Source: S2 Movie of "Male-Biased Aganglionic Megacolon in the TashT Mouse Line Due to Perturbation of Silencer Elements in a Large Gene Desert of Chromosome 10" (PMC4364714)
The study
TashT is an insertional mutant mouse line found in a screen for genes involved in neural crest development, recognised by its patchy coat pigmentation. The authors examine how its enteric nervous system forms. This system is built by neural crest cells that enter the embryonic gut and colonise it from front to back.

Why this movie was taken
It is the homozygous (TashT Tg/Tg) example of live imaging at the migration front; a separate movie shows a control embryo. The intestine of an e11.0 embryo was exposed, suspended in culture medium at 37°C and 5% CO2, and imaged by confocal microscopy (10x objective, 250 µm thick stacks). Single panel, greyscale. The signal is YFP from a co-inserted transgene that labels migrating neural crest derivatives; in this line YFP also appears in non-crest mesenchymal cells of the cecum and proximal hindgut regions. Cultures were imaged for 6 h; the frame interval and scale of this file are not stated. 36 frames.

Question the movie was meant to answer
How do the YFP-labelled cells at the tips of the chains move over time, in speed and direction, in a homozygous mutant gut?

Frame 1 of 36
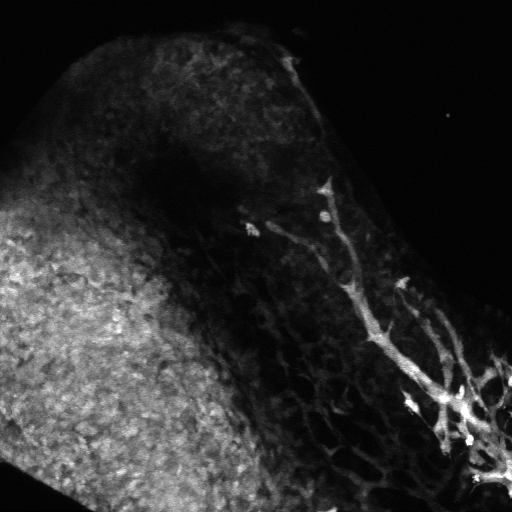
The enteric nervous system arises from neural crest cells that enter the embryonic gut and move as a wave from front to back. They travel largely in chains, with cells held to one another by adhesion molecules such as N-cadherin and L1CAM. In other work, GDNF acting through RET drives their migration and proliferation, while EDN3 acting through EDNRB keeps them undifferentiated; both ligands are abundant around the cecum at this stage. Behind the front, a growing population helps sustain the advance. If tip cells move too slowly or wander, the distal bowel can be left without neurons. The movie asks whether homozygous TashT cells have such a defect in speed or direction.

Here the front has not filled the field. A dense YFP-positive network at the rear feeds a thick chain that forks into two slender strands, and shorter chains run beside it. The strand tips carry small protrusions, consistent with cells probing the tissue ahead. A few bright cells appear separate from the chains, including a smooth, rounded cell beside one fork strand that may be preparing to divide. A thin strand of unknown identity lies farther ahead along the gut edge. The broad, granular YFP domain is probably the cecal or proximal hindgut mesenchyme that this line also labels, so expression alone does not identify migrating cells. One frame cannot yet reveal speed or persistence.

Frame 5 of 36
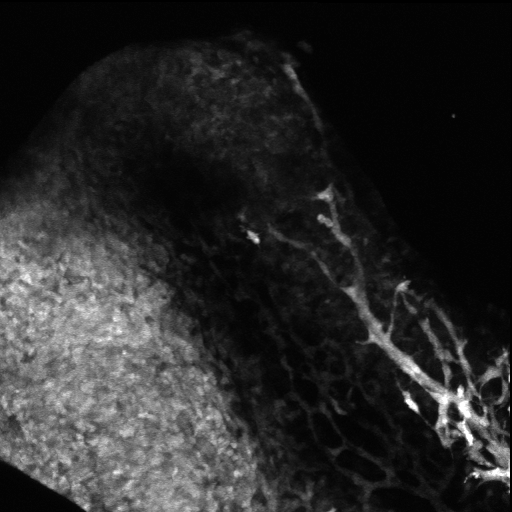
The crest cells are rewiring the chains more than pushing the front forward, and one of them is probably dividing. Beside its fork strand, the rounded cell stays smooth for about four frames, then pinches into two nearly equal lobes that still touch, with the rear lobe against the strand. Rounding followed by an even split is what cytokinesis would look like, although a cell bending or blebbing cannot be excluded without a nuclear marker. A bright rounded cell at the rear elongates along its chain, perhaps respreading after division.

The thick chain's side spur and a fine process from the tip cell of the neighbouring short chain meet early in the interval and stay joined, forming a bridge between the two chains. Behind that tip cell, its own chain thins and a gap opens, so contacts are being lost as well as made. Such exchange probably depends on actin-driven protrusions and reversible cell adhesion.

At the fork, neither tip makes a clear net advance. One tip cell weakens its forward protrusion and starts a sideways one, so it is probing rather than travelling. The surrounding tissue itself slides rearward by somewhat less than one cell diameter here, carrying the tips with it, so their apparent retreat is not cell migration.

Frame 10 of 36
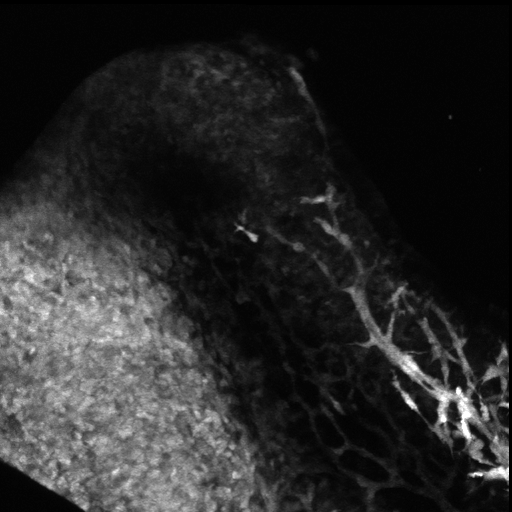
The front cells are still exploring more than advancing, and much of their activity points across the migration path. At the fork, one tip cell lengthens its sideways process roughly at right angles to its strand, while the strand's end barely moves. Behind it, the two lobes of the recently pinched cell draw out into one rod-shaped profile against the strand, consistent with two daughters respreading end to end, or with a single cell that did not complete division and is being taken into the chain. Rounded swellings form in the strand just behind it and along the other fork branch; these could be cell bodies shortening, passing through or rounding to divide.

The isolated cell ahead grows a forked forward process without carrying its body far, and the bright cell beside the thick chain also extends a forward process. Protrusion is therefore active in this mutant gut, but is not yet converted into travel.

The bridge changes as its slender middle gives way to a ragged cell and a stubby, forked spur; whether they still touch is unclear. The thick chain sends a fine new process toward its neighbour, and on its opposite, free flank another spur lengthens into a slender process, showing that contacts and new territory continue to be tested.

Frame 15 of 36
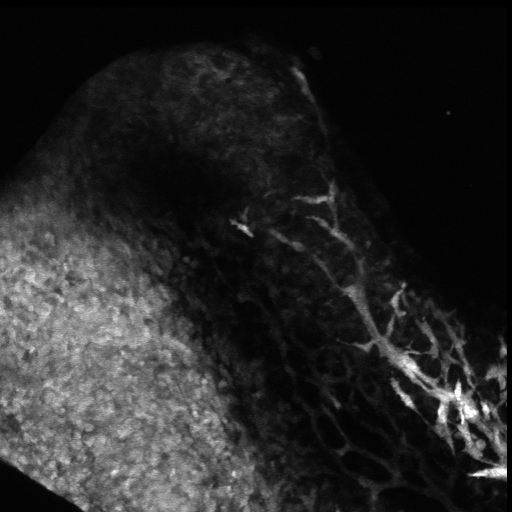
The crest cells keep remodelling their links while the front holds nearly still. The fine process from the thick chain now reaches the shoulder of a cell in the neighbouring short chain and persists, so this contact test has probably become a new bridge; only a lasting junction or pull between the chains would confirm adhesion. At the older bridge, the ragged cell draws into a smoother, elongated body with a forward tip and a hooked rear, suggesting that it is polarising. On the free flank of the thick chain, the spur thickens into a triangular body with a long process, as if a cell were beginning to leave sideways.

At the fork, one tip cell keeps its sideways process and starts a faint forward one, while its neighbour narrows and reaches slightly forward. The swelling on the other branch stays round and in place for most of the interval and only begins to elongate at its end, with no daughters visible; this argues against a cell body travelling past. The isolated cell adds a sideways branch with little displacement, and the bright cell beside the thick chain pulls back its slender forward process.

Farther back, one cell becomes spindle-shaped while another rounds up, perhaps before division. Motility machinery is clearly active, but persistent direction is still lacking at these tips.

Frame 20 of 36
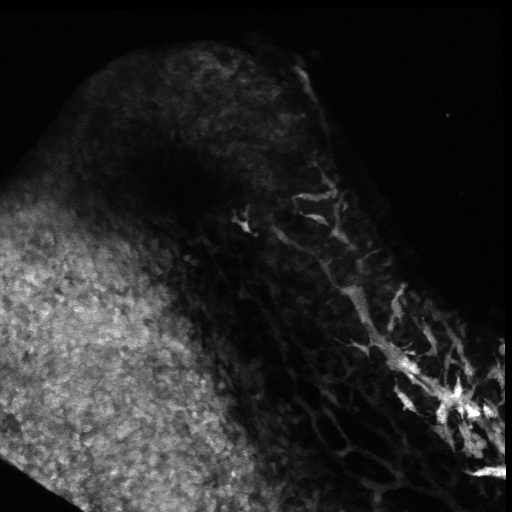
The network is now losing contacts faster than it gains them, and a leading cell is coming loose. At the fork, the cell that had narrowed and reached forward separates from the strand behind it. The strand thins between them until a clear gap remains, yet the freed cell hardly moves ahead, so detachment has not become travel. The neighbouring tip cell sends a fine process forward while keeping its sideways one, leaving it pulled in two directions.

Behind the front, the older bridge lets go of the thick chain as its elongated cell's rear end draws away. The newer bridge shrinks to a stub with at most a faint thread, so the earlier reading of it as a probable lasting link is weakened. The bright cell beside the chain shortens and broadens while its trailing tether fades. Adhesion turnover and actomyosin pulling probably underlie these separations, although thin links could also leave the imaged depth.

The isolated cell ahead keeps branching in place, and the rear rounded cell now lies in a lobed cluster, with division unresolved.

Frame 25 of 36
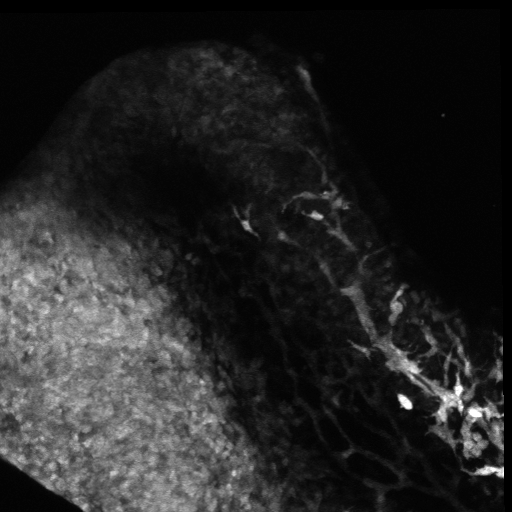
The chain network keeps breaking and rejoining, and one leading cell is drawing away from the front. At the fork, the forward process of the tip cell gains a thick, triangular base that slides off the sideways process and moves ahead, until only a narrow tail links it to the cluster. A cell body moving into its forward process would look like this. Behind it, bright rounded bodies appear where the tip cell joined its strand, perhaps cells rounding or fragments of a dying one, and the sideways process becomes thinner and bent.

The cell freed earlier shortens into a compact body with a curved process. The second fork branch thins behind its tip until its swelling is isolated. The isolated cell ahead lengthens its forward processes, yet its body hardly advances.

The bright cell beside the thick chain draws in its processes early in the interval and stays a compact oval. Mitotic rounding is possible, but no daughters appear, so simple retraction or early death also fits. At the rear, the lobed cluster resolves into several rounded bodies.

Links still recover: the older bridge's cell reaches back to the thick chain, then retracts and becomes beaded, while the newer bridge seems restored by a process from the neighbouring cell. On the chain's free flank, the spur cell is now held by only a thin neck.

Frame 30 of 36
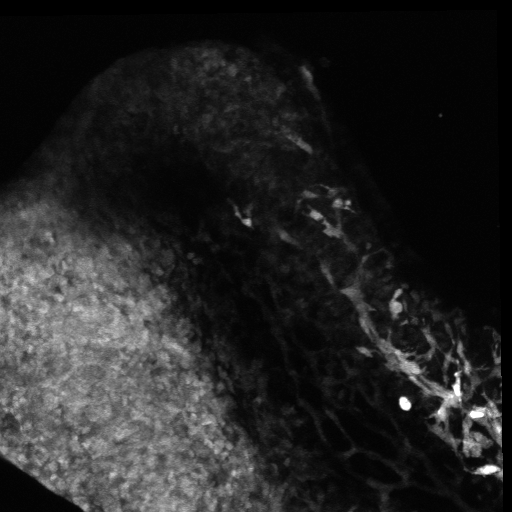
One leading crest cell now turns reach into travel. Its tail breaks from the front cluster at the start of the interval, its trailing end draws forward, and the material gathers into a thicker spindle separated from the cluster by a clear gap. Its centre moves ahead by almost two rounded-cell diameters in four frames. A cell body sliding into its leading process, with actomyosin pulling up the rear, fits well; an entry from another depth is less likely because the profile can be followed from frame to frame. This is the clearest forward move so far, but it is made by a cell leaving the chain.

Its former neighbours do not follow. The sideways process shortens, and the rounded bodies in the cluster resolve into one smooth sphere with smaller bodies beside it. The compact cell freed earlier instead rebuilds its rear link, and a beaded bridge joins it to its strand again. The swelling on the other branch stays cut off, with no visible link behind it. The isolated cell ahead loses reach without advancing, and the older bridge's cell becomes stubbier.

On the thick chain's free flank, the spur cell becomes a small, compact body with only a fine trace to the chain. Farther back, the compact oval cell rounds further without dividing. The lobed cluster becomes flatter and less distinctly beaded, somewhat favouring respreading over fragmentation.

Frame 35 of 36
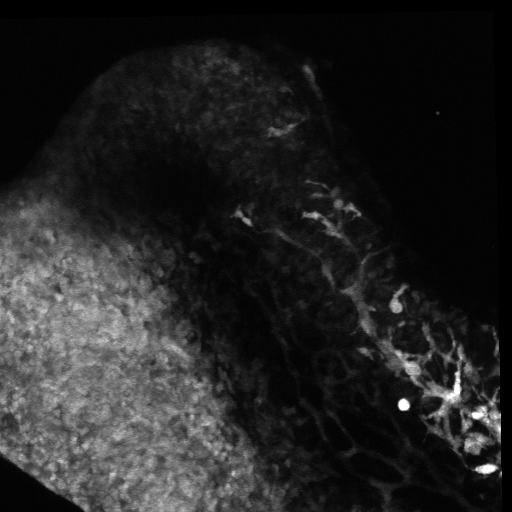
The leading crest cell keeps travelling even while it changes shape. The cell that left the front cluster shortens and becomes compact, then re-extends with a branched front and a long process pointing back toward the gut edge. Its axis swings round, yet its centre holds nearly the same heading as before and moves ahead by almost two more rounded-cell diameters, slowing at the end. Shape and direction of travel are therefore separable here: repolarising, probably through a new actin-rich front, has not yet turned the cell aside.

Behind it, the fork branch nearer the isolated cell becomes a continuous slender strand across the earlier gap and sends a faint thread toward that cell's rear, which probably touches it. The isolated cell's bulk shifts only slightly into its own forward process. In the front cluster the large sphere stays round and undivided, while a small body beside it stretches a branched process toward the gut edge and another cell extends a thin forward process; the cluster makes little net advance. The reattached cell lengthens at its front without leaving its strand.

The compact cell beside the thick chain becomes nearly spherical without dividing, leaving arrest, mitosis or early death possible. The mutant cells are therefore motile, and one is clearly directional, while most stay close to where they were.

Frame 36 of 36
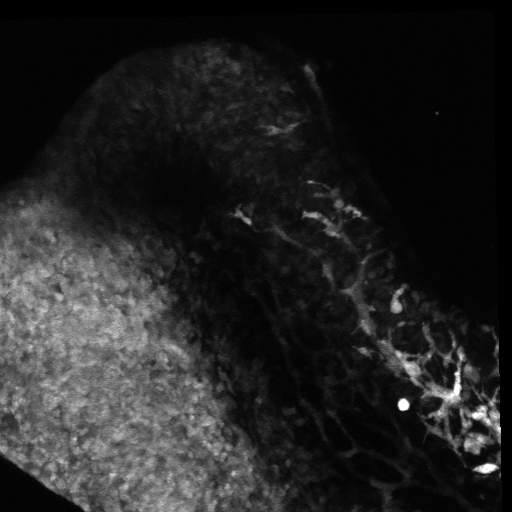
The crest cells end the movie still remodelling, with the front barely moved over this single interval. The cell that left the front cluster stretches a thin process farther ahead while its process toward the gut edge shortens and fades. Its body hardly shifts, so this step is protrusion at one end with retraction at the other.

Behind the front, the small cell beside the thick chain puts out a fine forward process. The drop-shaped cell near the gut edge thickens at its neck, as if its body were moving into its process. At the rear, the bright spindle cell's thin tether to the network fades to a trace and its tip blunts, so this contact is weakening, though a faint link may remain.

The spherical cell neither divides nor fragments, so its fate stays open, and the sphere in the front cluster is likewise unchanged. The isolated cell and front cluster keep their positions. In this mutant gut protrusion and contact turnover persist, but sustained forward travel is seen in only one leading cell; whether that is abnormal needs the control tracks.

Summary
Enteric neural crest cells colonise the gut as adhesive chains whose tips explore the tissue ahead. If the file spans the full 6 h, one frame is about 10 min; neither interval nor scale is stated. At frame 1, a thick chain forks into two strands behind unfilled tissue.

A rounded cell beside one strand pinches into two lobes at frames 5–6 and respreads, probably a division. Through frame 15 (about 2.4 h), tip cells extend processes, often sideways, while cells behind make and break bridges, with little net advance. By frame 20 (about 3.3 h), a tip cell has detached without travelling far; it rejoins its strand by frame 30. Between frames 20 and 25, another cell draws out of the fork tip. It breaks free at frame 26 and travels ahead to frame 36. The second branch is cut behind its tip from about frame 24 and rejoined at frames 32–34. Beside the thick chain, a spur becomes a small, nearly separate cell.

The thick chain's forward part ends dimmer and more frayed, but not consistently narrower. Cells spreading out of it, weakened adhesion, bleaching or focus drift could explain this. Protrusion persists throughout, but the front as a whole barely advances.

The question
The movie answers this partly. Most tip cells show low net speed and unstable direction: they extend, retract and turn while their bodies stay nearly in place. The front cluster and the isolated cell ahead end close to where they began. The clear exception is the cell that leaves the fork tip. From frame 26 to 36 its centre moves about 3.6 rounded-cell diameters, roughly two per hour if frames are 10 min apart, along an almost straight path (net distance 0.97 of path length) even as its long axis swings round.

The tissue also deforms: near the front it slides rearward by somewhat under one cell diameter in the first ten frames and then drifts back, so small displacements are unreliable. Without a scale or confirmed interval, I cannot give absolute speeds.

The control movie starts with its network already much farther into the tip of the loop. Its front network also breaks, rejoins and turns, and it changes shape faster: local pattern similarity after six frames is 0.74, against 0.84 in the mutant. Control mesenchyme also changes somewhat more (0.87 against 0.92), and the fields differ in position and density. One gut of each genotype cannot show a genotype effect; that needs matched tracks from several embryos.

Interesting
1. The one cell that travels far and straight is on its own (frames 26–36). In E12.5 mouse colon, solitary crest cells were slower and more tortuous than cells in contact with others, with paths resembling a random walk (PMC4101823). This cell may be a chance straight run, follow an unlabelled guide, or differ because of genotype or stage. Confidence in the straight path is high, in its cause low. Photoconverting single tip cells and tracking them in three dimensions, in mutant and control, would test this.

2. The bright cell beside the thick chain starts to round at about frame 21, and is nearly spherical and undivided at frame 36, perhaps 2.5 h later. A control crest cell rounds from about frame 29, splits at frame 33 and respreads within a few frames. A second sphere in the mutant front cluster stays round from about frame 29 to the end. Mitotic delay, early death or phototoxicity could explain these. The rounding is certain, its cause is not. A histone reporter with live caspase imaging, plus a low-light control, would distinguish them.

3. A fainter YFP-positive mesh beside the chains keeps almost the same loops from frame 1 to 36 while bright chains remodel. It may be mesenchyme, a vessel-like network or settled crest. I am confident it is stable, not of its identity. Staining for SOX10, RET and PECAM1 would separate these.

